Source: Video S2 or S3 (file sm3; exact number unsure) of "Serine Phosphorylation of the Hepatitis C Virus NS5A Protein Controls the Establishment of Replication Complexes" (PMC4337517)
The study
The authors change serine 225, a phosphorylation site in NS5A, to alanine (S225A, cannot be phosphorylated) or aspartic acid (S225D, mimics phosphorylation) in JFH-1 virus and replicons. They examine replication and where viral and host components lie in cultured human liver-derived Huh7 cells.

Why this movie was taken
It belongs to a set of live confocal recordings of cells with wild-type, S225A or S225D virus, made to look at NS5A movement. The file does not say which virus is shown. NS5A is tagged with Emerald GFP (green). Single panel, one colour. Thin white outlines are drawn on the frames, without labels. 200 frames; the printed clock runs from 0.0 to 3.6 min, about 1.1 s per frame. Scale bar 10 µm. The cell line in the videos is presumably Huh7; it is not stated for them specifically.

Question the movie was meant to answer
How, if at all, do NS5A-positive structures move over a few minutes in a living cell carrying this virus?

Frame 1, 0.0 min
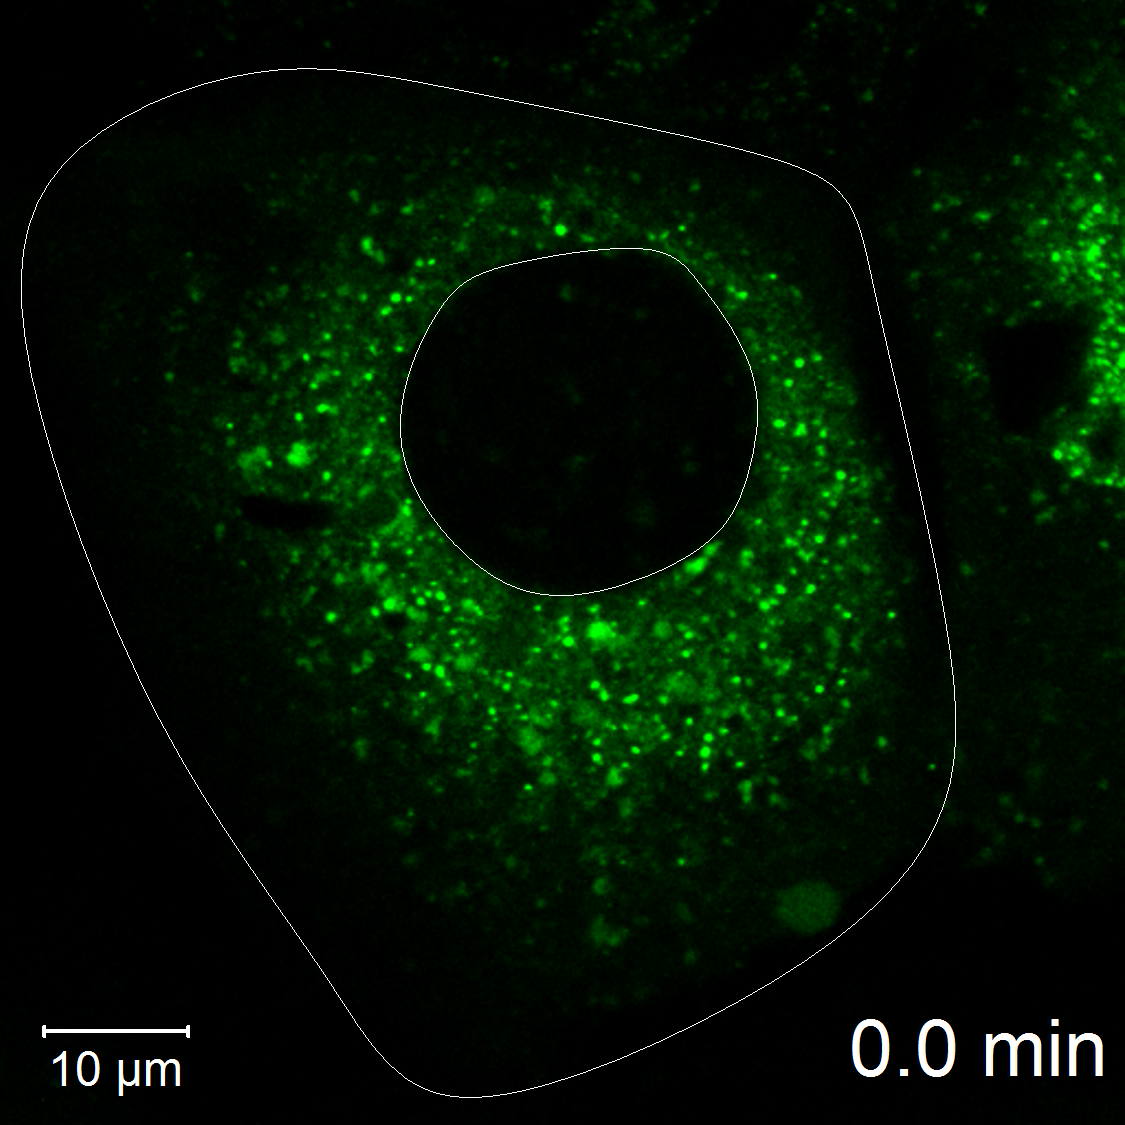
The hepatitis C virus in this cell, presumably a Huh7 hepatoma cell, has gathered its NS5A around the nucleus, where the ER is densest. NS5A has no known enzyme activity. From other work, an N-terminal amphipathic helix anchors it to the cytosolic face of ER-derived membranes, where it binds viral RNA and recruits polymerase and host factors such as the lipid kinase PI4KIIIα. It also reaches lipid droplets, where assembly begins. Phosphorylation is thought to tune these roles, hence the serine 225 mutants.

Here, NS5A-GFP forms hundreds of submicron puncta and fewer irregular clusters 1–2 µm wide, set in a fainter haze. The puncta are probably replication sites, lipid-droplet-associated pools or transport intermediates, and the haze is probably NS5A on ER; no second marker separates these. The nucleus, apparently the inner outline, is almost free of signal, as expected for a membrane-bound protein, and NS5A thins sharply toward the cell edge. A neighbouring cell also expresses it.

One frame shows an established distribution, not movement. In earlier studies, large NS5A foci were mostly static while small ones travelled along microtubules; the next minutes test this here. Perinuclear crowding alone cannot identify the virus.

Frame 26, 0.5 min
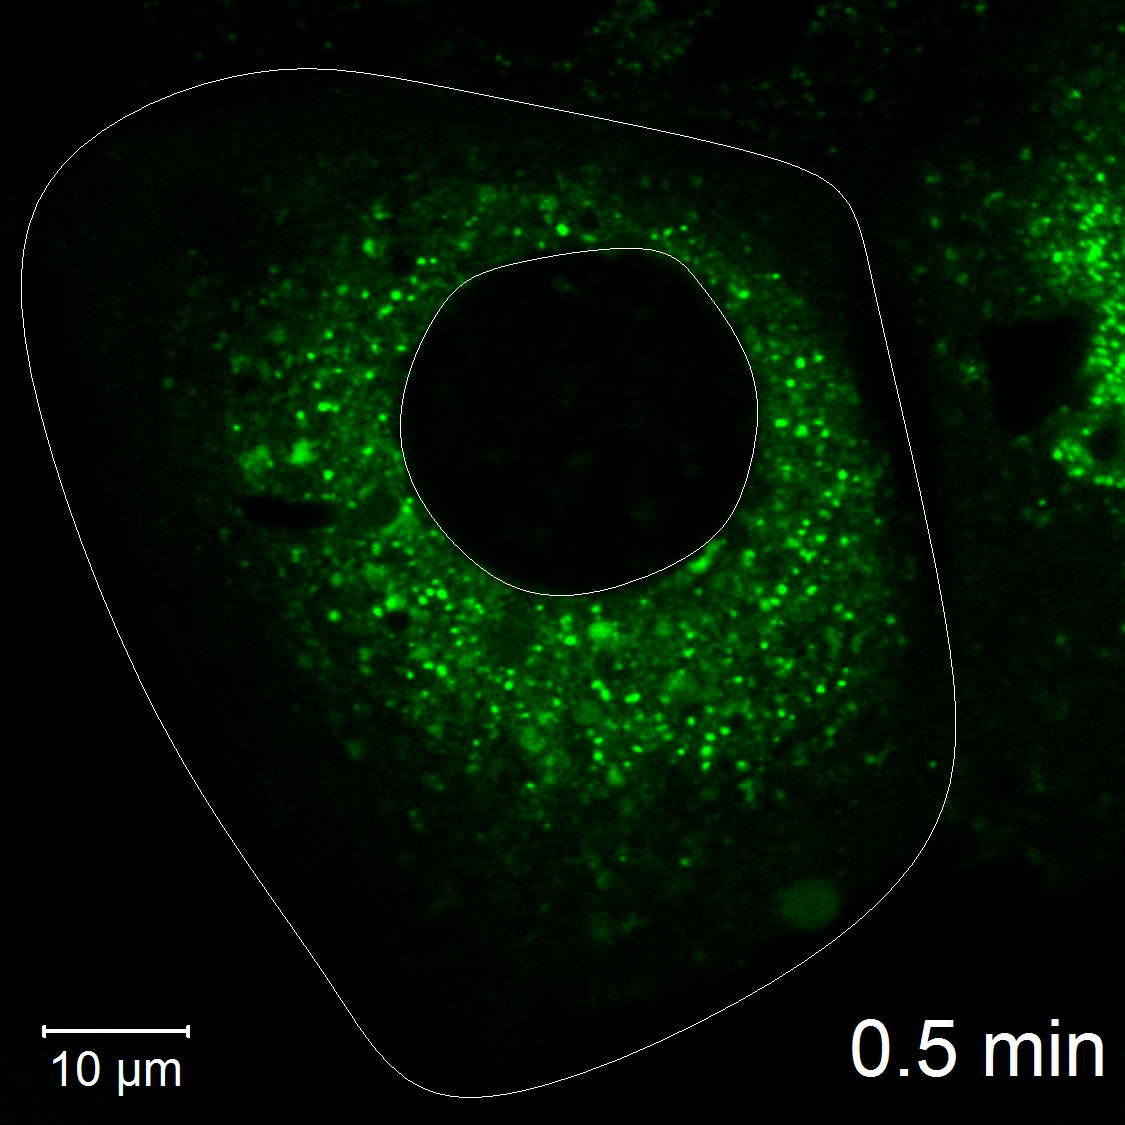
Most of the virus's NS5A is held in place over this half minute, but a few small structures at the outer edge of the perinuclear zone travel. The larger clusters beside and below the nucleus, and the bright puncta around them, keep their arrangement; a typical bright punctum shifts by less than 0.1 µm. They are probably tethered, either as part of ER-derived replication membranes or by contact with organelles such as lipid droplets.

At the fringe, a punctum on the nucleus's flank covers about 2.3 µm in 13 s, and another above the nucleus moves 1.7 µm in about 8 s and settles against a second body. Nearer the cell margin, two NS5A bodies that began 2.5–3 µm apart meet at about 0.4 min and stay in contact. Runs at 0.2–0.5 µm per second that end in a stop fit intermittent microtubule transport, as described for small peripheral foci elsewhere (PMC5795441), but no microtubule marker shows the track, and pulling by moving ER is possible.

NS5A toward the periphery fades without a stream toward the nucleus; slight focus drift or bleaching explains this better. A static majority has been reported for wild-type virus too, so it does not identify the mutant.

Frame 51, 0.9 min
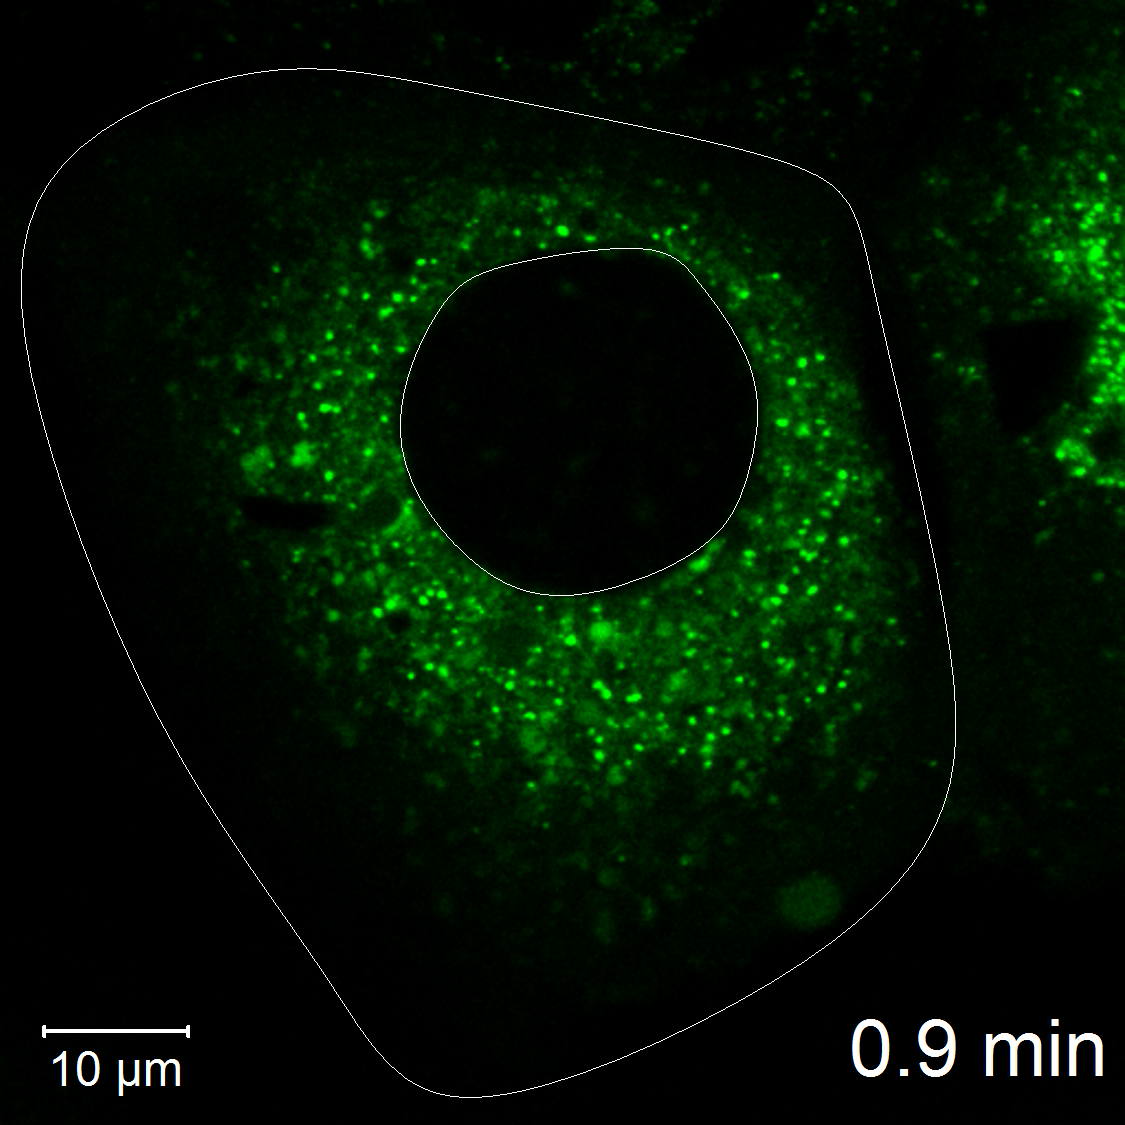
Most NS5A stays anchored over these further 25 seconds or so. The bright cluster just beneath the nucleus, the close group of puncta below it and the pair of clusters on the nucleus's other flank all keep their spacing, with shifts of no more than a few tenths of a micrometre. The surroundings hold still too: the NS5A-free gaps, possibly vacuoles or large lipid droplets, and the curved NS5A rim beside the nucleus stay put, so the puncta are fixed relative to nearby organelles.

Their displacement grows only slightly with time: about 0.06 µm over 5 seconds and 0.09 µm over the whole interval for bright puncta. That fits confinement better than free diffusion, by which a vesicle of this size would probably have wandered about a micrometre. Attachment to ER-derived membranes remains the likeliest cause, although a crowded cytoskeleton could also cage them.

Toward the cell edge, the two joined NS5A bodies turn about each other and shift together by roughly 1.5 µm along the fringe without parting, so something probably holds them together. Elsewhere at the fringe a faint body moves nearly 2 µm in about 8 seconds and comes to lie against a neighbour. Transport or local ER remodelling could drive either.

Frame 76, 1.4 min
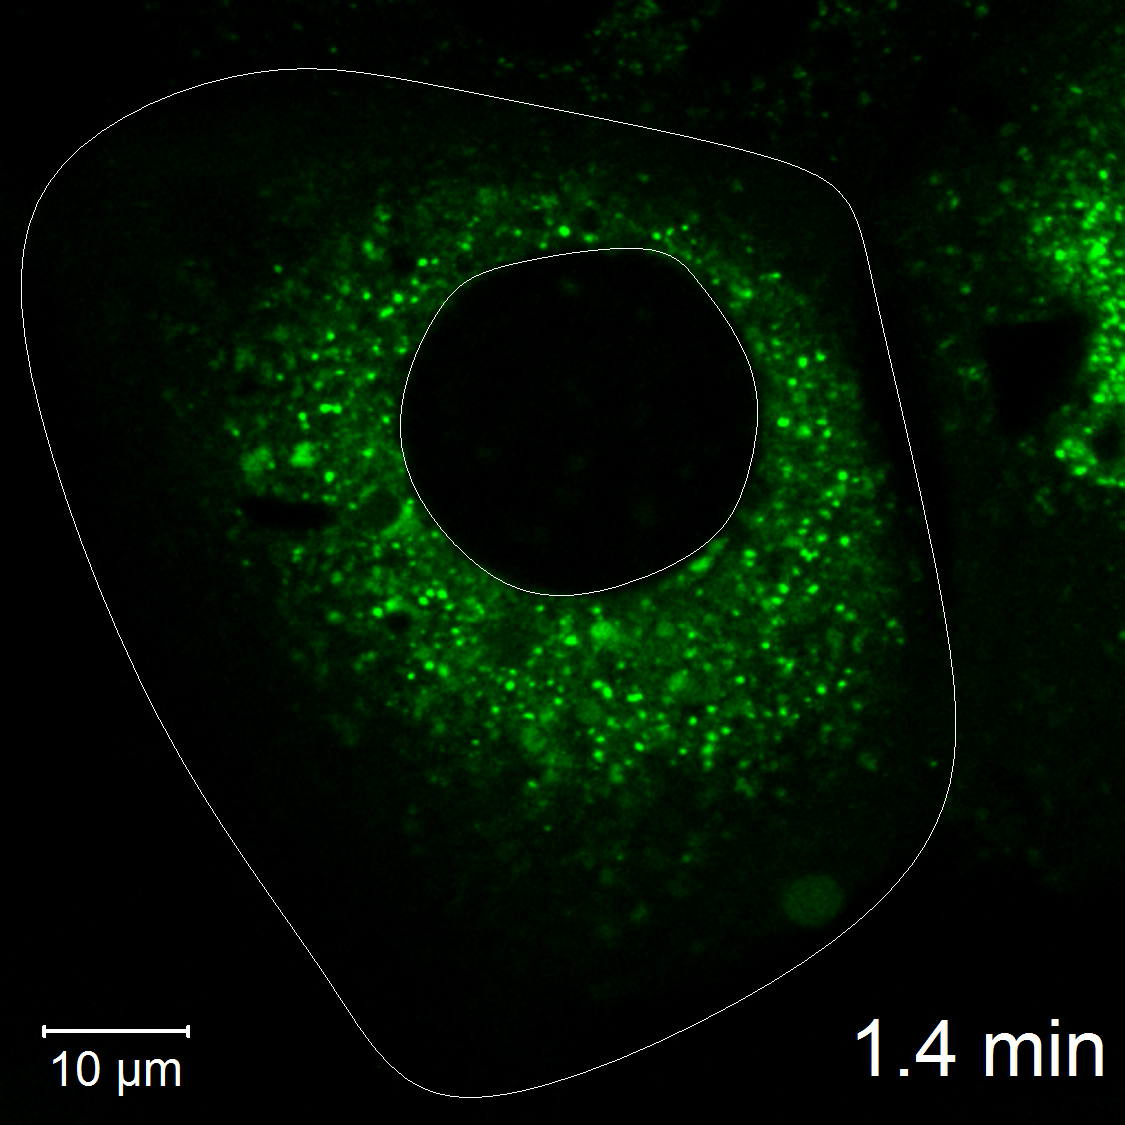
NS5A remains anchored through this half minute. The clusters beside and below the nucleus, and most bright puncta, again shift by only a tenth or two of a micrometre, keeping their spacing. Confinement now has over a minute of support. A faint, isolated punctum near the cell margin, where crowding cannot hide movement, also holds its place, so immobility is not limited to the dense perinuclear membranes.

The outer fringe is livelier. The pair of NS5A bodies there stays in contact, swinging round each other and stretching apart briefly without separating, while their common centre shifts by about a micrometre. Such tumbling fits two membrane bodies linked to each other or to the same strand of ER better than sustained motor transport of either one. Above the nucleus a few small puncta also creep by a micrometre or so, and still fainter structures nearer the periphery change shape and fade.

Near the cell margin, a round body about 4 µm wide stays evenly dim and almost stationary. It could be a vacuole or degradative compartment holding GFP, or simply autofluorescent; without a second marker its identity is open.

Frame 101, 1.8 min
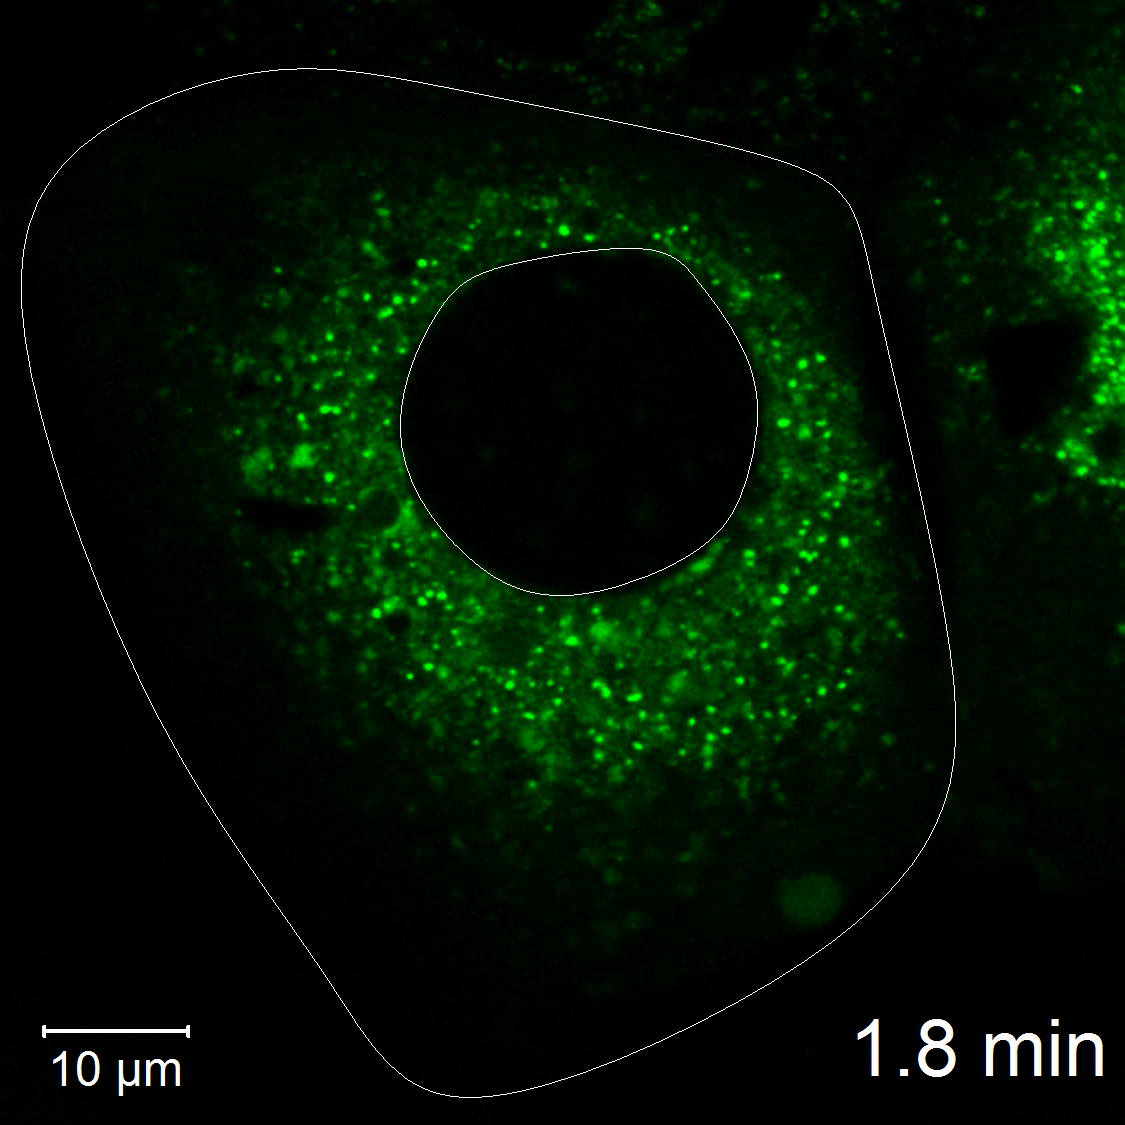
NS5A stays locked into its perinuclear pattern, so confinement now has nearly two minutes of support: the large clusters beside and below the nucleus and the bright puncta between them keep their arrangement. Photobleaching of perinuclear NS5A-GFP foci elsewhere found a relatively static internal architecture, whereas peripheral foci were often highly motile (PMC5795441). This movie shows that the structures stay put, not whether single molecules turn over.

The fringe matches the second half of that description. Between about 1.4 and 1.6 min, one NS5A body along its lower edge runs some 2.8 µm in 12 s, reaching about 0.5 µm per second, then stops and stays. That speed and abrupt stop fit a short motor-driven run along a microtubule, though a sliding ER strand could also carry it. At about 1.5 min the joined pair near the cell margin comes apart, and its two bodies end 2.5–3 µm from each other, each remaining visible. Their contact was therefore reversible, not fusion into one body.

The isolated punctum near the cell margin keeps its site within about 0.3 µm while dimming to roughly a third, so it probably slipped partly out of the focal plane.

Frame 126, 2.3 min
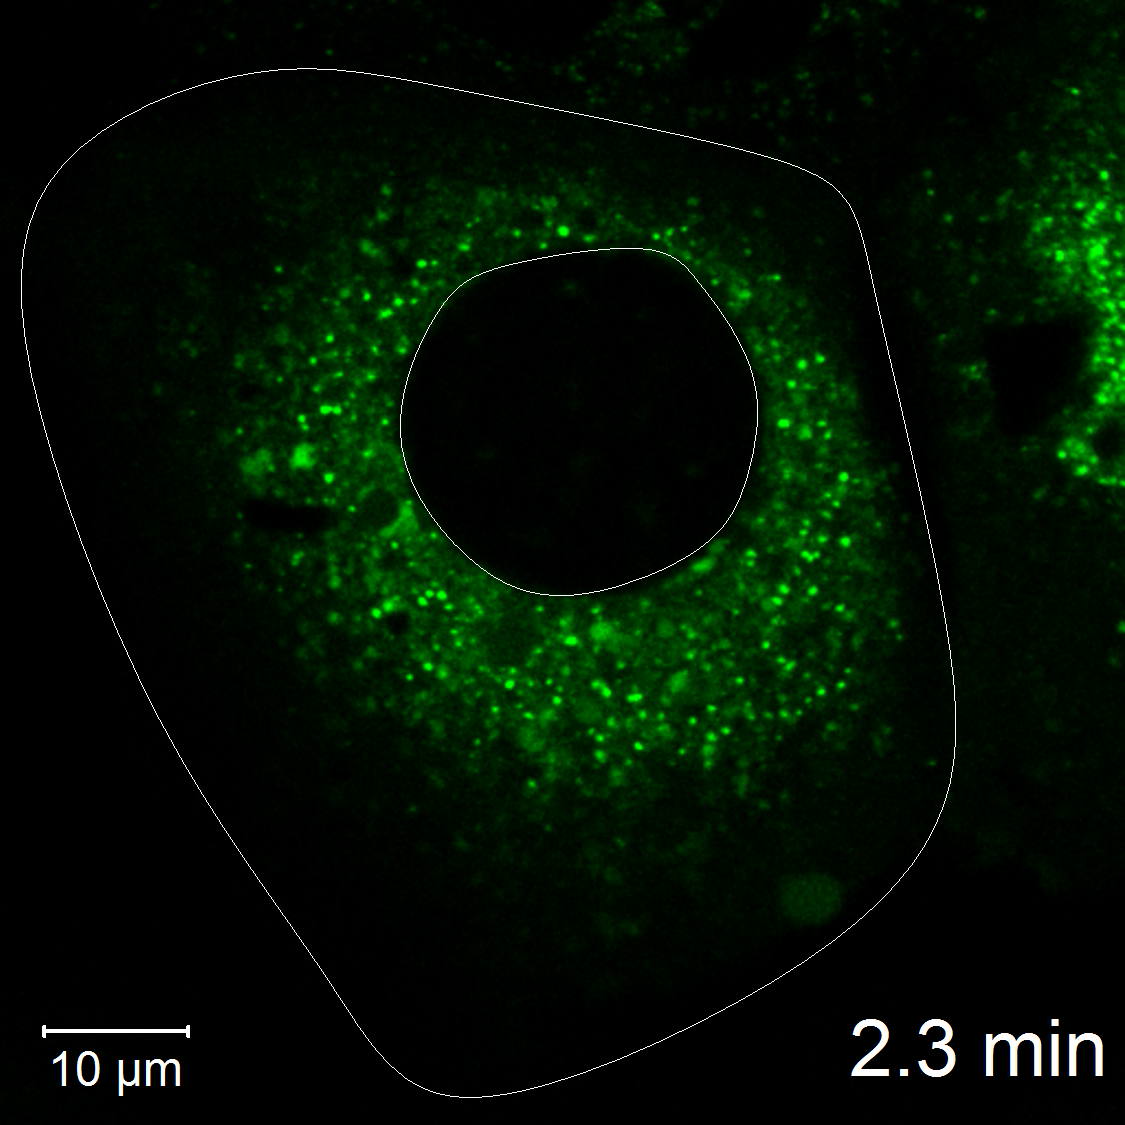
The virus's NS5A keeps its perinuclear arrangement for another half minute. The clusters beside and below the nucleus and most bright puncta between them hold their spacing, so confinement now has over two minutes of support. Attachment to ER-derived membranes or lipid droplets remains the probable cause.

The isolated punctum near the cell margin brightens again at essentially its old position, as expected if an intact structure moved briefly out of the focal plane. This cautions against reading each disappearance at the fringe as departure or breakdown.

A mobile minority is still active outside the dense zone. One punctum above the nucleus moves 1.7 µm in about 9 s, and another, in the thin cytoplasm beyond the nucleus, moves nearly 2 µm in about 10 s before pausing; both fit short transport runs. The two fringe bodies that had parted come back into contact near 1.9 min, and one then trails a curved strand of NS5A that still reaches the other, which suggests a membrane link between them. The faint NS5A patches farther out grow dimmer with no stream of export; focus shift or mild bleaching fits better.

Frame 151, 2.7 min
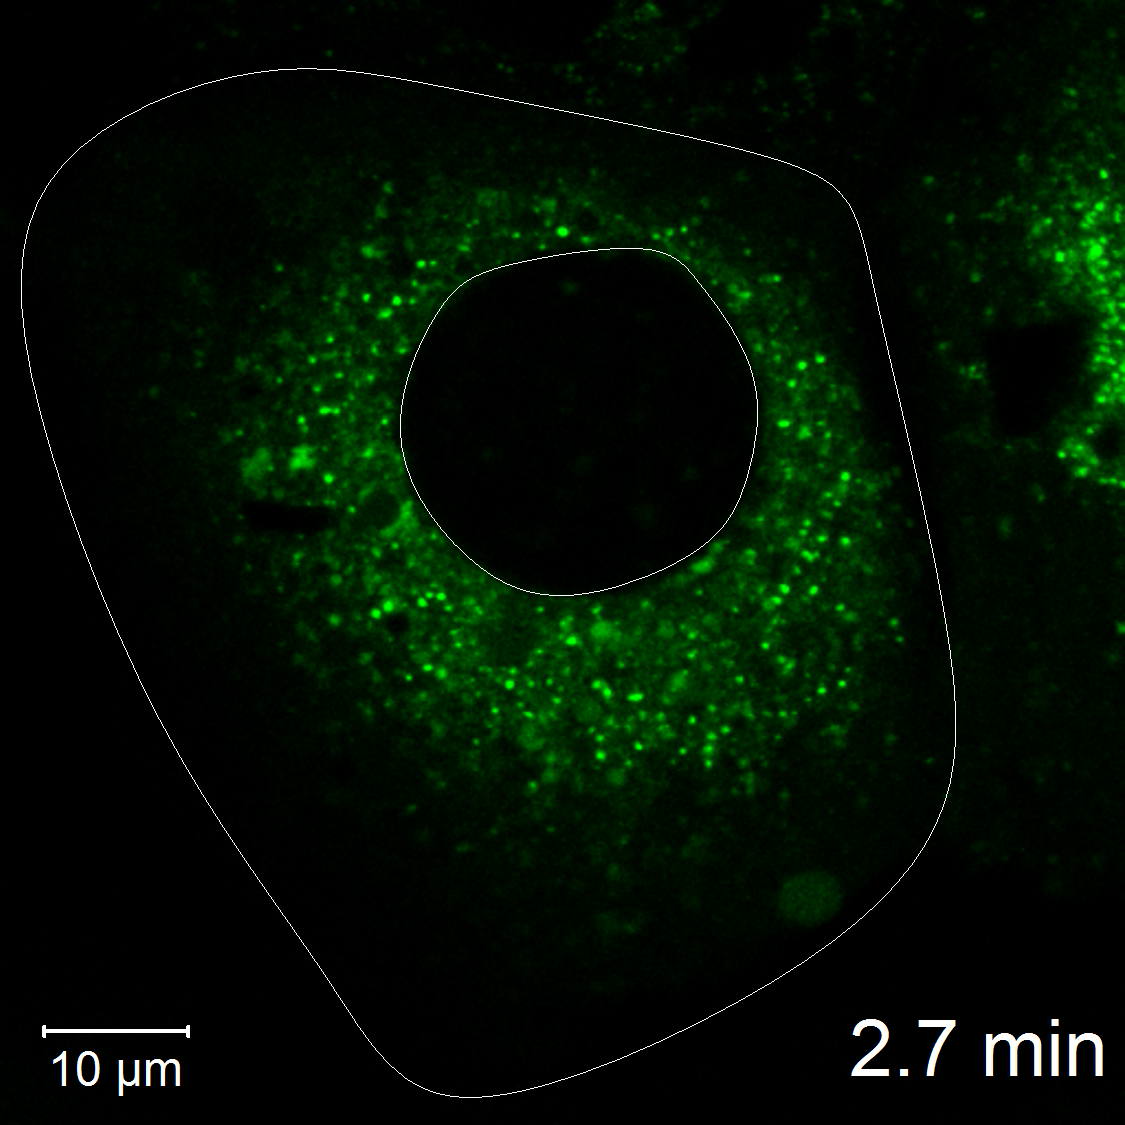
The perinuclear NS5A stays confined, now for close to three minutes: the clusters beside and below the nucleus and most bright puncta between them keep their spacing. One cluster on the nucleus's flank, beside the elongated NS5A-free gap, becomes more lobed without leaving its site. It may be a group of tethered membranes shifting against one another, or one body tilting through the focal plane; nothing visibly splits off.

The fringe shows the opposite behaviour. Just after 2.6 min, one of the two touching NS5A bodies near the cell margin breaks contact and heads outward, covering about 2.3 µm in 4–5 s. Its partner stays behind. Half a micrometre per second in one direction is typical of microtubule motors in other cells, so this is probably a transport run.

In the neighbouring cell, an NS5A body below the large NS5A-free space draws out into a streak, separates from a brighter punctum and moves about 2.5 µm within some 7 s to a new site, where it rests as a patch about 1 µm wide. This looks like stretching and detachment of a membrane body followed by transport. Both events involve faint structures away from the dense zone.

